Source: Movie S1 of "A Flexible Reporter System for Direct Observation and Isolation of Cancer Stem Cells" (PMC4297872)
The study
The authors built a lentiviral fluorescent reporter, SORE6-GFP, meant to mark cancer stem cells. Six copies of a SOX2/OCT4 response element and a minimal CMV promoter drive a destabilised copepod GFP, so the signal should fade soon after the reporter turns off. They test how marked and unmarked cells behave in culture and in mice.

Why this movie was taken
Human breast cancer cells of the MCF10Ca1h line carrying the reporter were FACS-sorted to enrich for GFP-positive (SORE6+) cells, seeded at low density and filmed without drug treatment. It is a single field combining phase contrast (grey) with GFP fluorescence (green, reporter active); cells without green are scored as SORE6−. Imaging was on an IncuCyte with a 20× objective, every 2 h for about 5 days. The printed clock runs from day 0, 0:00 to day 4, 16:00 (112 h). There is no scale bar in the frames shown. Cells can enter from outside the field.

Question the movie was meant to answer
As sorted reporter-positive cells divide and form colonies, what happens to reporter expression in them and their descendants, when, and where?

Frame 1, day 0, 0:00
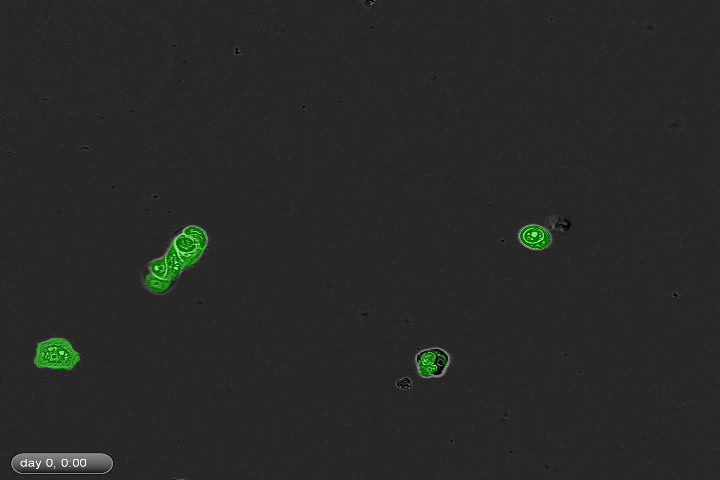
These are MCF10Ca1h breast cancer cells, epithelial cells that attach, spread and divide into cohesive colonies. Each carries SORE6-GFP as a readout of SOX2/OCT4 activity: when these stemness factors, or close paralogues, occupy the six response elements, the minimal promoter drives GFP. Because this GFP is destabilised, a cell must keep transcribing it to stay lit; one that shuts the program down should go dark within hours, rather than merely diluting old protein over several divisions. Sorting has removed most SORE6− cells, so the experiment asks whether the positive state is passed faithfully to daughters or whether positive cells regenerate negative ones.

At the start, nearly every cell has the reporter on. One cell lies flat with an angular outline and is already well attached. A tight chain of several cells, all positive, adheres along shared borders; they may be sisters or cells that settled together, so its ancestry is uncertain. A lone oval positive cell is less spread. The remaining compact body is only partly GFP-positive: its two lit lobes, probably two cells, press against a dark part that is either a SORE6− cell or a dim one. That matters, since a negative cell present now could found negative progeny without any switching. Nearly all lit cytoplasm sits at one display ceiling, so GFP reads here as above or below a threshold, and differences in SOX2/OCT4 activity among lit cells are hidden.

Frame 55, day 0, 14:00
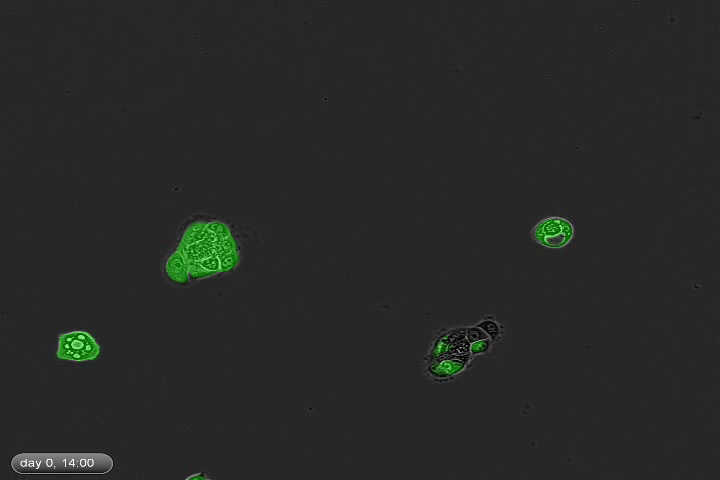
The two main clusters are diverging in reporter state. The positive chain has pulled in on itself and spread into a cohesive island, probably as cell-cell adhesion tightens, and all its cells still drive SORE6-GFP at 14 h. Its larger footprint may include divisions, but the crowded borders hide them.

The partly positive body loses visible GFP as it opens out. It stayed a compact oval until about 8 h and its lit area grew until 10 h, covering about two fifths of it; by 14 h it has spread into a small cluster of several cells, and the lit area has shrunk by about a third, to roughly one sixth of the cluster. Multiplication of negative founders cannot by itself shrink the lit area, so some members have probably lowered the reporter, or their weak GFP has sunk below the display threshold as they flattened. Dark regions were there from the start, so negative founders may still contribute to the dark majority.

Both single cells remain positive and undivided. The angular one has accumulated large vacuoles, possibly from stress after sorting, without losing the reporter. Another positive cell has edged into view below the angular cell and the island.

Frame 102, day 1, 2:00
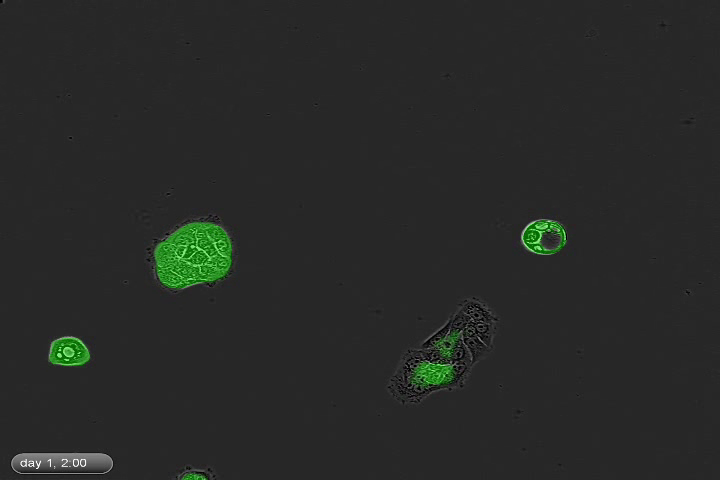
The positive island is dividing without losing its reporter. At 18 h a SORE6+ cell on its edge rounds into a refractile sphere, as an epithelial cell does for mitosis; by 20 h rounded and spreading cells lie there, probably its daughters, and by 22 h they have flattened back into the sheet. All stay positive, so this probable division did not switch off SOX2/OCT4-type activity within about 8 h.

The mixed cluster proliferates too, and its reporter is graded rather than simply on or off. The cell that rounds there at 18 h is weakly SORE6+, at well under half the signal of bright cells; at 20 h a touching pair with no detectable GFP lies nearby. If these are its daughters, weak GFP fell below detection across the division, but the parentage is unproven. The cluster then spreads, its flat, dark cells flanking a positive core. The positive patches shift between frames and do not follow cell borders cleanly, perhaps because dim cells fall below the display threshold, so I cannot claim any cell switched.

Both single positive cells remain vacuolated and undivided at 26 h, so reporter activity alone does not guarantee cycling.

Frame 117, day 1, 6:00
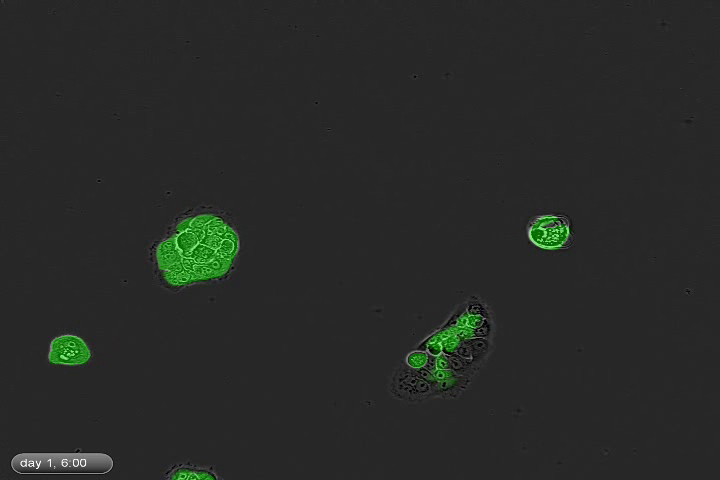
The SORE6+ cells in the mixed cluster now appear to be cycling, so its growth is not just negative cells multiplying. A positive cell rounds there by 28 h, and at 30 h a positive sphere sits at the cluster's edge, either that cell still in mitosis or a daughter. Over the same 2 h, SORE6-GFP appears along a band reaching the cluster's far end, where cells had been dark. Positive cells may have divided and crawled there, negative cells may have switched on, or dim cells may have thickened above the display threshold. Flat SORE6− cells persist alongside, so neither state has taken over.

In the positive island, two cells are rounded at 30 h, probably entering or leaving mitosis, with the reporter still on throughout.

The lone cells' large vacuoles shrink or break into smaller ones, perhaps as endosomal fluid is cleared, but neither cell divides. The positive cell at the lower border is at least two cells.

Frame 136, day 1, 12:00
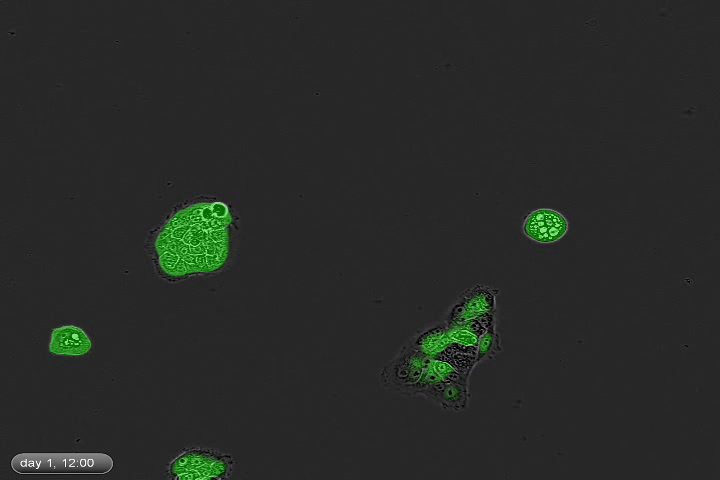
Reporter activity in the mixed cluster is changing faster than cell division alone easily explains. At 32 h a SORE6+ sphere sits among the flat cells; at 34 h a sphere with at most a trace of GFP lies close by at the edge. By 36 h that sphere is gone, and separate positive cells appear on either side of where it was, in areas that had looked dark. They may be daughters of that near-dark cell, if its reporter was rising or its signal had dipped during mitosis, when transcription largely stops, or daughters of the earlier positive sphere. Migration or a dim signal crossing the display threshold could also explain them, so this is suggestive, not proof, of switching from negative to positive.

The positive island keeps its state: its two rounded cells settle back into the sheet by 32 h, fitting completed mitosis. Two refractile cells protrude at its edge at 36 h, probably new daughters, though dying cells are possible.

Both lone cells remain positive, vacuolated and undivided.

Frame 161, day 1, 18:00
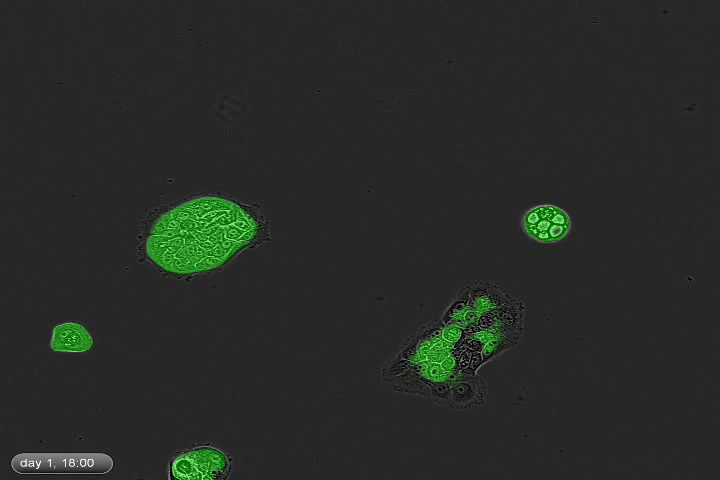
SORE6− cells now seem to be arising by reporter loss at the mixed cluster's spread margin. The positive cell at its lower tip dims at 38 h, is barely lit at 40 h and is dark by 42 h; dim cells on the neighbouring flank fade too. No rounding accompanies the tip cell's fading, and destabilised GFP could clear this fast once SOX2/OCT4-type activity falls. Thinning below the display threshold remains possible. The remaining positive cells pack into a compact core, so cell position may influence state, though that is a guess.

At the cluster's far end, GFP nearly vanishes at 38 h and returns by 40 h. Such a fast reversal suggests cell movement or threshold crossing, which weakens my earlier hint of negative-to-positive switching there.

In the positive island, the two refractile cells flatten by 38 h, favouring mitosis over death, and the island spreads while staying positive.

Both lone cells stay positive and undivided; the round one's vacuoles enlarge, probably by fusing.

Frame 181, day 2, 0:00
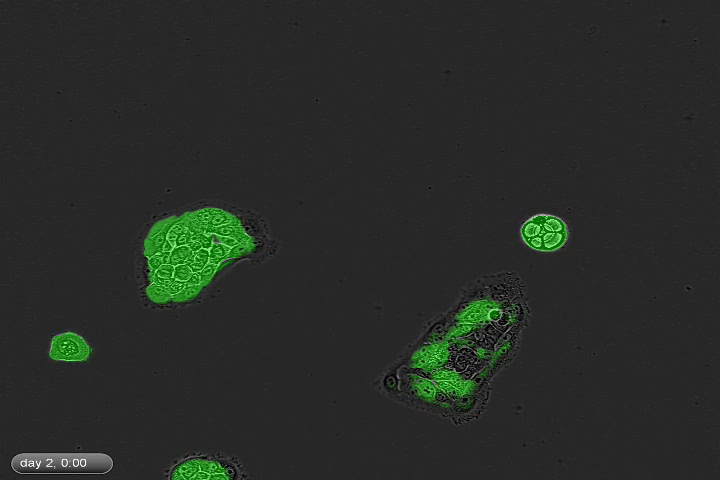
The positive island is now changing shape by moving its cells, and its first SORE6− or very dim cells appear at its edge. A SORE6+ cell pushes out of one corner over a broad thin lamella at 44 h, and by 48 h the island has lobes at two ends, with a small gap between cells near the leading side. Adhesion is probably loosening locally as edge cells pull outward. Most of the dark fringe is lamella too thin to register GFP, but at the leading corner it now holds cell bodies with visible nuclei and no GFP. They may be edge cells that lowered the reporter, or weak ones flattened below the display threshold. The rest of the island stays lit.

In the mixed cluster, the compact positive core I described does not last. By 44 h GFP has spread along the lower part, and by 48 h positive cells form separate groups, some near the margin that had darkened. Rearrangement or reactivation could explain this, so the earlier loss may have been temporary and position a poor predictor. A rounded cell beside the upper group is probably in mitosis.

The round lone cell's vacuoles become fewer and larger, supporting fusion; neither lone cell divides.

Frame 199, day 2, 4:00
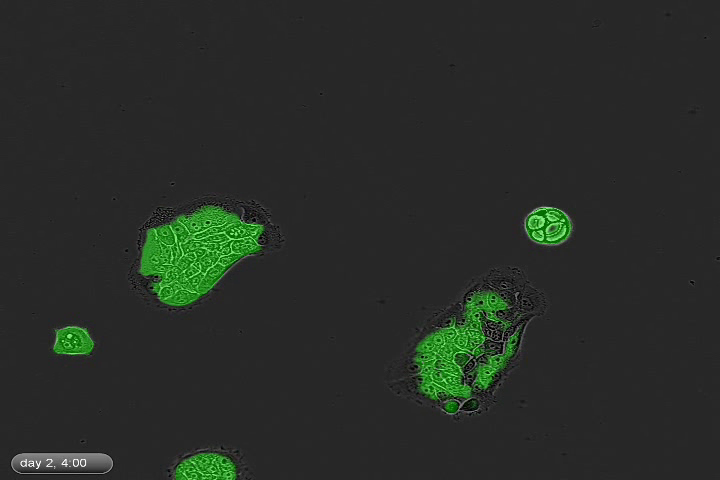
Dark cells become clear at two edges of the positive island, so a SORE6− fringe starts early in the third day. Flat cells with nuclei but no detectable GFP lie at the leading corner and in a notch on the opposite side at 50 h, and are still there at 52 h. Because they adjoin fully lit neighbours, falling SOX2/OCT4-type activity in edge cells is likely, though flattening of weak positives could contribute. The island closes its internal gap by 50 h, and its body stays positive and keeps growing.

In the mixed cluster, a pair with very unequal GFP appears at the lower edge. A positive cell is rounded there at 50 h, probably in mitosis; by 52 h, one bright and one faintly lit small cell touch nearby. If they are sisters, GFP was shared unequally or fell within about 2 h, which is unexpected because cytoplasmic GFP normally divides between both daughters. A flat dark cell already lay at that tip at 50 h and may simply have rounded up, so parentage is unproven.

The cell rounded beside the upper group at 48 h has flattened by 50 h, fitting mitosis. Positive groups merge into one broad territory and the opposite flank's positive band widens, through spreading, division or reactivation, yet dark cells persist between them and at the far end. Neither lone cell divides.

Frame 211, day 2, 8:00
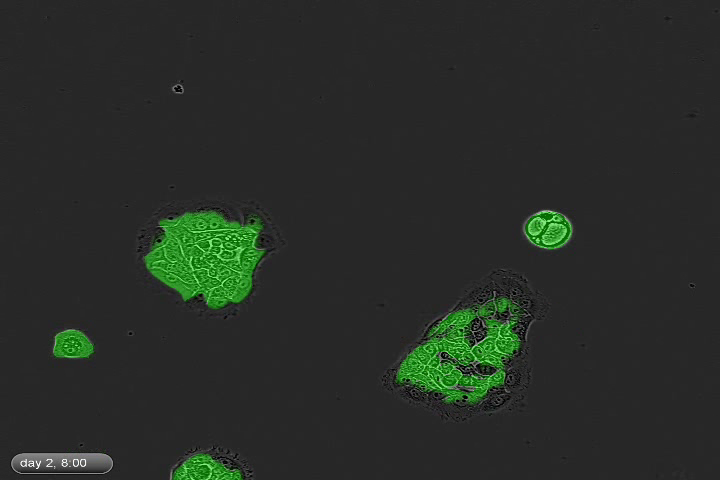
SORE6+ cells are taking over more of the mixed cluster's interior, while SORE6− cells persist at its rim. The lit share of the cluster has climbed from about one sixth at 14 h to roughly two fifths at 56 h, so positive territory has outgrown the cluster as a whole. At 54 h a positive cell bulges from the flank beside the dark centre, probably rounded for mitosis. By 56 h it has flattened, and positive cells bridge the two flanks, leaving only small dark pockets. One division cannot fill that area in 4 h, so cells probably also moved inward, switched on, or thickened past the display threshold. The unequal pair at the lower edge is gone by 56 h and flat dark cells line that margin; its dimmer member may be among them, but its fate is untraceable because that edge was out of view at 54 h.

In the positive island's dark corner, one flat cell gains faint GFP at 54 h and is brighter by 56 h, while its nucleated neighbour stays dark. Some rim cells are therefore dim positives near the threshold, and loss there is not all one way. The lower-border colony also shows a dark flank, from reporter loss or thinning.

The round lone cell's vacuoles merge further; neither lone cell divides.

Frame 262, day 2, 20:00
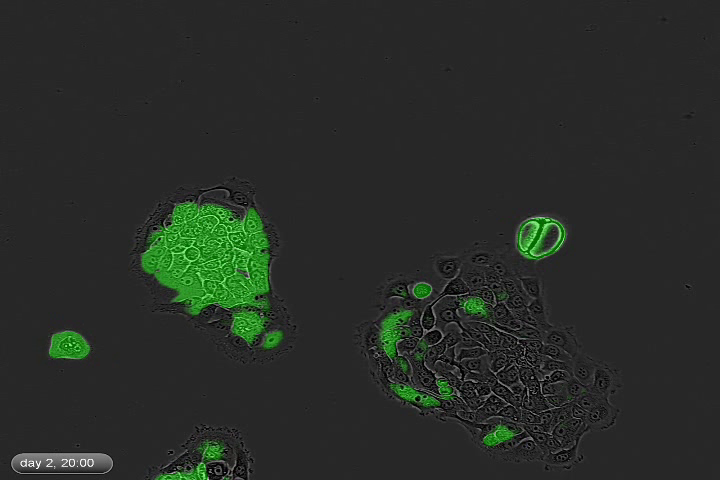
The mixed cluster flips toward SORE6− within 12 h, reversing the spread of positive cells I described at 56 h. GFP disappears first from the centre by 58 h, leaving a positive ring that fragments from 62 h; by 68 h only scattered positive cells remain in a looser sheet about twice as large, and the lit area itself has fallen by about 60%. Negative cells multiplying cannot alone explain this, because formerly positive territory darkens too fast. Many cells have probably lowered SOX2/OCT4-type activity and cleared the destabilised GFP. Spreading could dim thin cells, but several rounded central cells at 66 h are also dark, which thinning does not explain.

A positive sphere on one flank at 58 h is replaced by touching positive and dark round cells at 60 h, another possible asymmetric division, though parentage is unproven and the small dark sphere could be dying.

The positive island behaves differently: its lit area grows by about 40% over the same 12 h while positive cells push out from one corner. The flat, dark cells that began at its edges spread along more of the rim. The lower-border colony looks patchier, though only its edge is in view. Both lone cells stay positive and undivided, so reporter loss is not field-wide.

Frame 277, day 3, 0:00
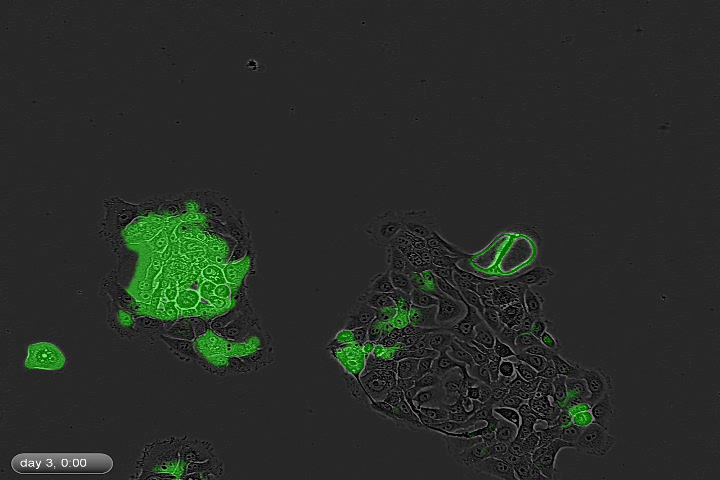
SORE6− cells now surround much of the positive island, so even the colony that stayed lit longest is clearly mixed. By 72 h its dark rim holds many flat cells with visible nuclei on several sides. More dark cells separate the protruding positive group from the main body, where a positive bridge stood at 70 h. Edge cells have probably lowered SOX2/OCT4-type activity, though rearrangement or thinning could contribute. Several positive cells inside the island round up by 72 h, probably for mitosis, so the positive core is still cycling and its lit area holds steady.

The mixed cluster stays mostly SORE6−, but its few positive cells change places. GFP appears at the dark far end by 70 h and a small group remains there at 72 h, while a lower patch fades. Reactivation or movement could explain this.

The cluster's dark cells reach the round lone cell by 72 h and spread around its base. As that cell stretches, its GFP retreats to a cytoplasmic shell around the vacuoles and its lit area roughly halves, but the reporter is still visible. Neither lone cell divides.

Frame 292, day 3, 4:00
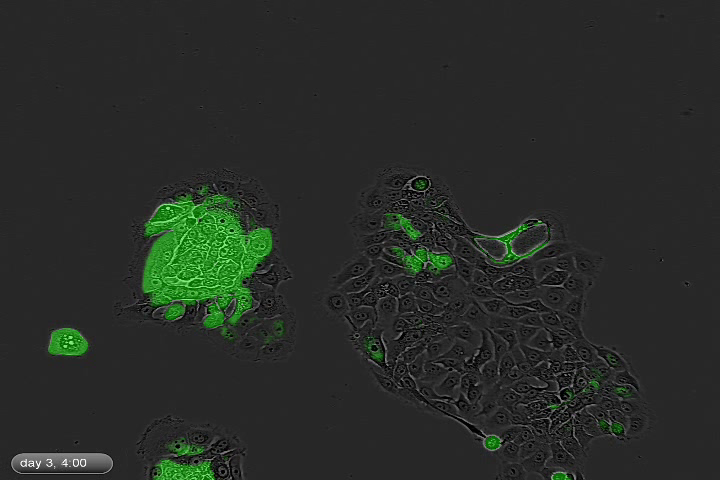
SORE6+ cells keep dividing in the positive island's core while the reporter fades in the group protruding from it. The rounded core cells have flattened by 74 h, still positive, fitting mitosis. The protruding group breaks into smaller positive cells among dim ones, and by 76 h its outer end holds only faint patches. Intermediate levels in cells with visible nuclei suggest falling transcription and GFP clearance caught on the way down.

The mixed cluster loses more signal: its flank and far-end groups dim by 76 h. Two dark central spheres at 74 h are gone by 76 h, probably SORE6− divisions. A positive sphere beneath the round lone cell also gives way to flat dark cells; it may have produced negative daughters, moved or detached.

The lower-border colony shows a strong positive core inside a dark rim, mostly because a shift of the field brings more of it into view. The round lone cell's lit shell keeps thinning around its vacuoles after the sheet has reached it, so stretching, contact or falling transcription could be dimming it. Neither lone cell divides.

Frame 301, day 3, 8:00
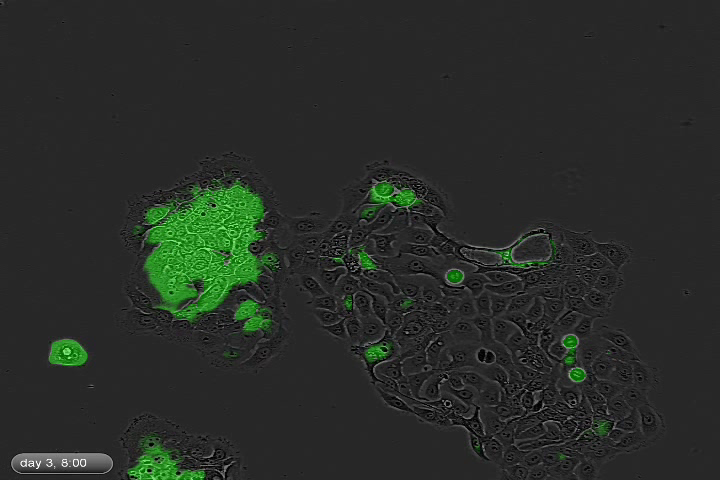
SORE6+ cells are appearing as rounded, probably mitotic cells within the mixed cluster's mostly dark sheet. By 80 h, bright spheres stand at the upper end, below the round lone cell and as a pair in the opposite flank, where flat cells were dark 2 h earlier. Rounding thickens a cell and could lift weak GFP above the display threshold; new activation during mitosis is less likely because transcription largely stops. Some flat "negative" cells may therefore be dim positives, though crawling is possible. A touching pair of dark round cells in the centre, probably finishing division, shows that others lack detectable GFP even when thick.

In the positive island, the protruding group briefly links into a chain around dark cells by 78 h. By 80 h it leaves a few positive cells among SORE6− neighbours, through rearrangement or reporter loss. The two colonies' dark rims now meet, so later SORE6− cells near that bridge cannot be assigned to either colony. The round lone cell loses GFP around one vacuole, probably as its cytoplasm thins; neither lone cell divides.

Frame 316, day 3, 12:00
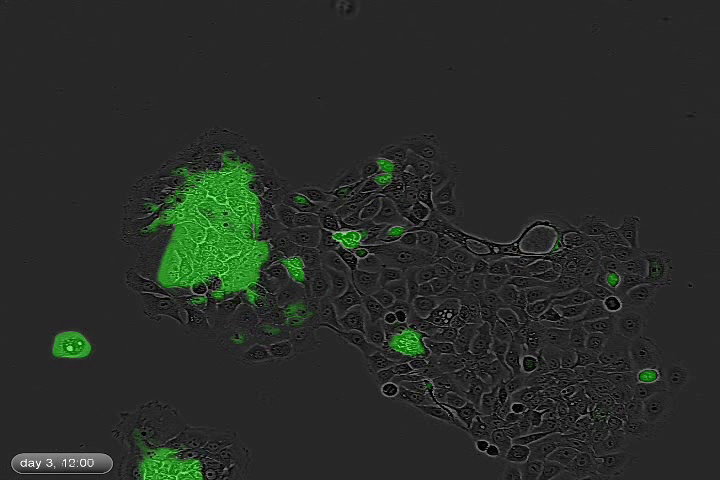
SORE6− cells now divide widely without showing GFP even when rounded. At 84 h, about a dozen dark spheres and touching pairs are scattered through the mixed cluster, outnumbering lit ones, most probably in or just leaving mitosis, though some could be dying. Because rounding thickens a cell, dimness from flattening cannot explain them, so part of this sheet is truly below detection and expanding by itself.

SORE6+ divisions give varied outcomes. At the upper end, a touching positive pair and a flat positive neighbour at 82 h are followed by only two flatter positive cells there, so probable daughters did not all keep visible GFP, unless one moved away. The positive spheres in the far flank and below the round lone cell leave mostly dark territory by 82 h, through reporter loss, movement or weak GFP sinking below threshold on flattening.

Beside the island, another positive pair forms at 82 h, while the protruding group fades to patches by 84 h. A dark pocket inside the island's lower edge holds round dark cells by 84 h, and a patch of the interior is slightly dim from 82 h.

The round lone cell keeps only a sliver of GFP around its vacuoles; the angular one stays positive and undivided.

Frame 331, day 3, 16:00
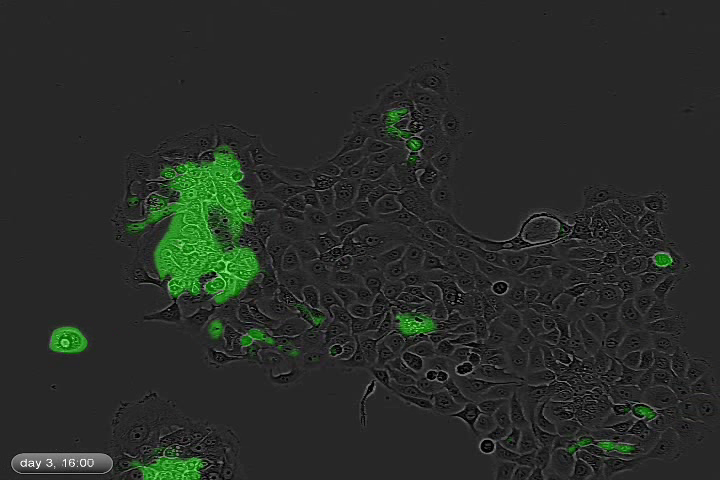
SORE6− cells are now appearing inside the positive island, not only at its rim. A patch of its interior that was slightly dim at 84 h dims further by 86 h and by 88 h is a dark hole with cells in it, enclosed by positive neighbours. Fading in place favours falling SOX2/OCT4-type activity and GFP clearance over invasion from outside, and position at the edge is evidently not required. Rounded positive cells within the island suggest it is still cycling.

Among the dark sheet, many SORE6+ spheres appear at 86 h, and most are gone by 88 h, leaving flat dark cells. This repeats the 80 h pattern, supporting weak GFP seen only when cells round, although reporter loss after division fits too. The positive pair beside the island had largely dimmed by 86 h, and the bridge is almost wholly dark by 88 h. Elongated positive cells at the far lower flank show that the positive state persists locally.

The angular cell remains positive and undivided.

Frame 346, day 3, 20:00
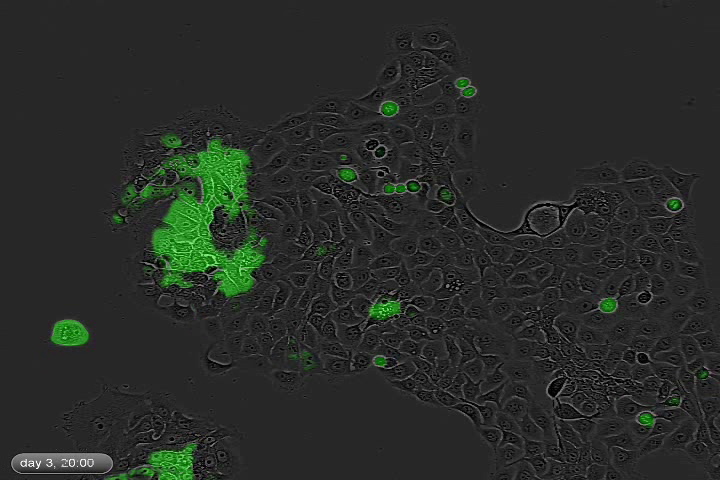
SORE6− territory inside the positive island is enlarging. The interior dark patch widens by 90 h, with dim cells along its outer side, and by 92 h it is a larger dark area bordered there by only a thin, broken positive strip. Graded fading among cells still in place supports falling SOX2/OCT4-type activity and GFP clearance, although some rearrangement is likely.

Across the dark sheet, GFP again tracks cell rounding. Two touching positive pairs, probably sisters, stand beside the island at 90 h, but only faint patches remain there by 92 h. At the upper end, positive cells fade by 90 h, then several spheres and a touching pair light up by 92 h in mostly dark territory. Weak GFP concentrated by rounding explains this recurrence best; a dark round pair nearby shows that rounding alone does not create signal. One flat, granular positive patch persists throughout, so some spread cells stay well above threshold.

The round lone cell, stretched around its vacuole, now shows no GFP, through thinning or reporter loss; the angular cell stays positive and undivided.

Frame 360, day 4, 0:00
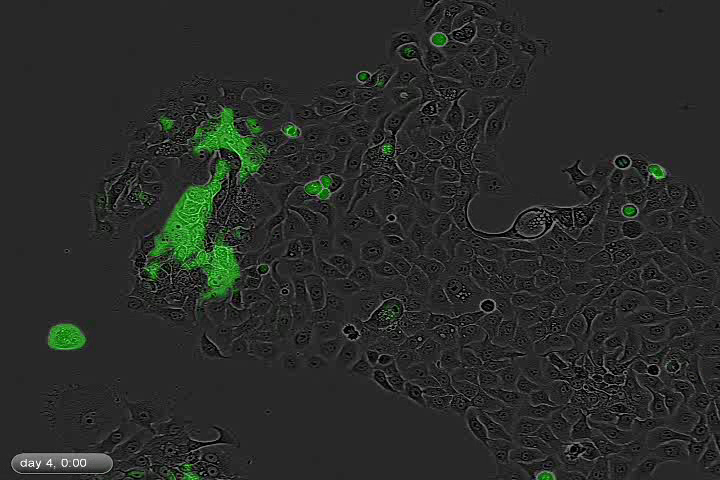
The positive island is losing its SORE6+ core in place. By 94 h its interior dark patch has broken through the thin positive strip to join the surrounding dark sheet, and by 96 h only a narrowed, lobed positive remnant is left. Granular dark cells fill the vacated territory, favouring reporter shutdown and GFP clearance, though the remnant's elongation shows that cells also rearrange. The protruding group fades to traces, and the lower-border colony's positive core shrinks too.

In the sheet, most earlier positive spheres are gone by 94 h. By 96 h a tight cluster of round positive cells lies beside the island in previously dark territory, perhaps neighbouring divisions, again fitting weak GFP revealed by rounding. The flat, granular patch I took as stably positive dims at 94 h and is barely speckled by 96 h, so its signal was not durable.

The round lone cell's vacuole becomes many small ones without GFP returning, weakening thinning as the sole cause. The angular cell remains positive and undivided.

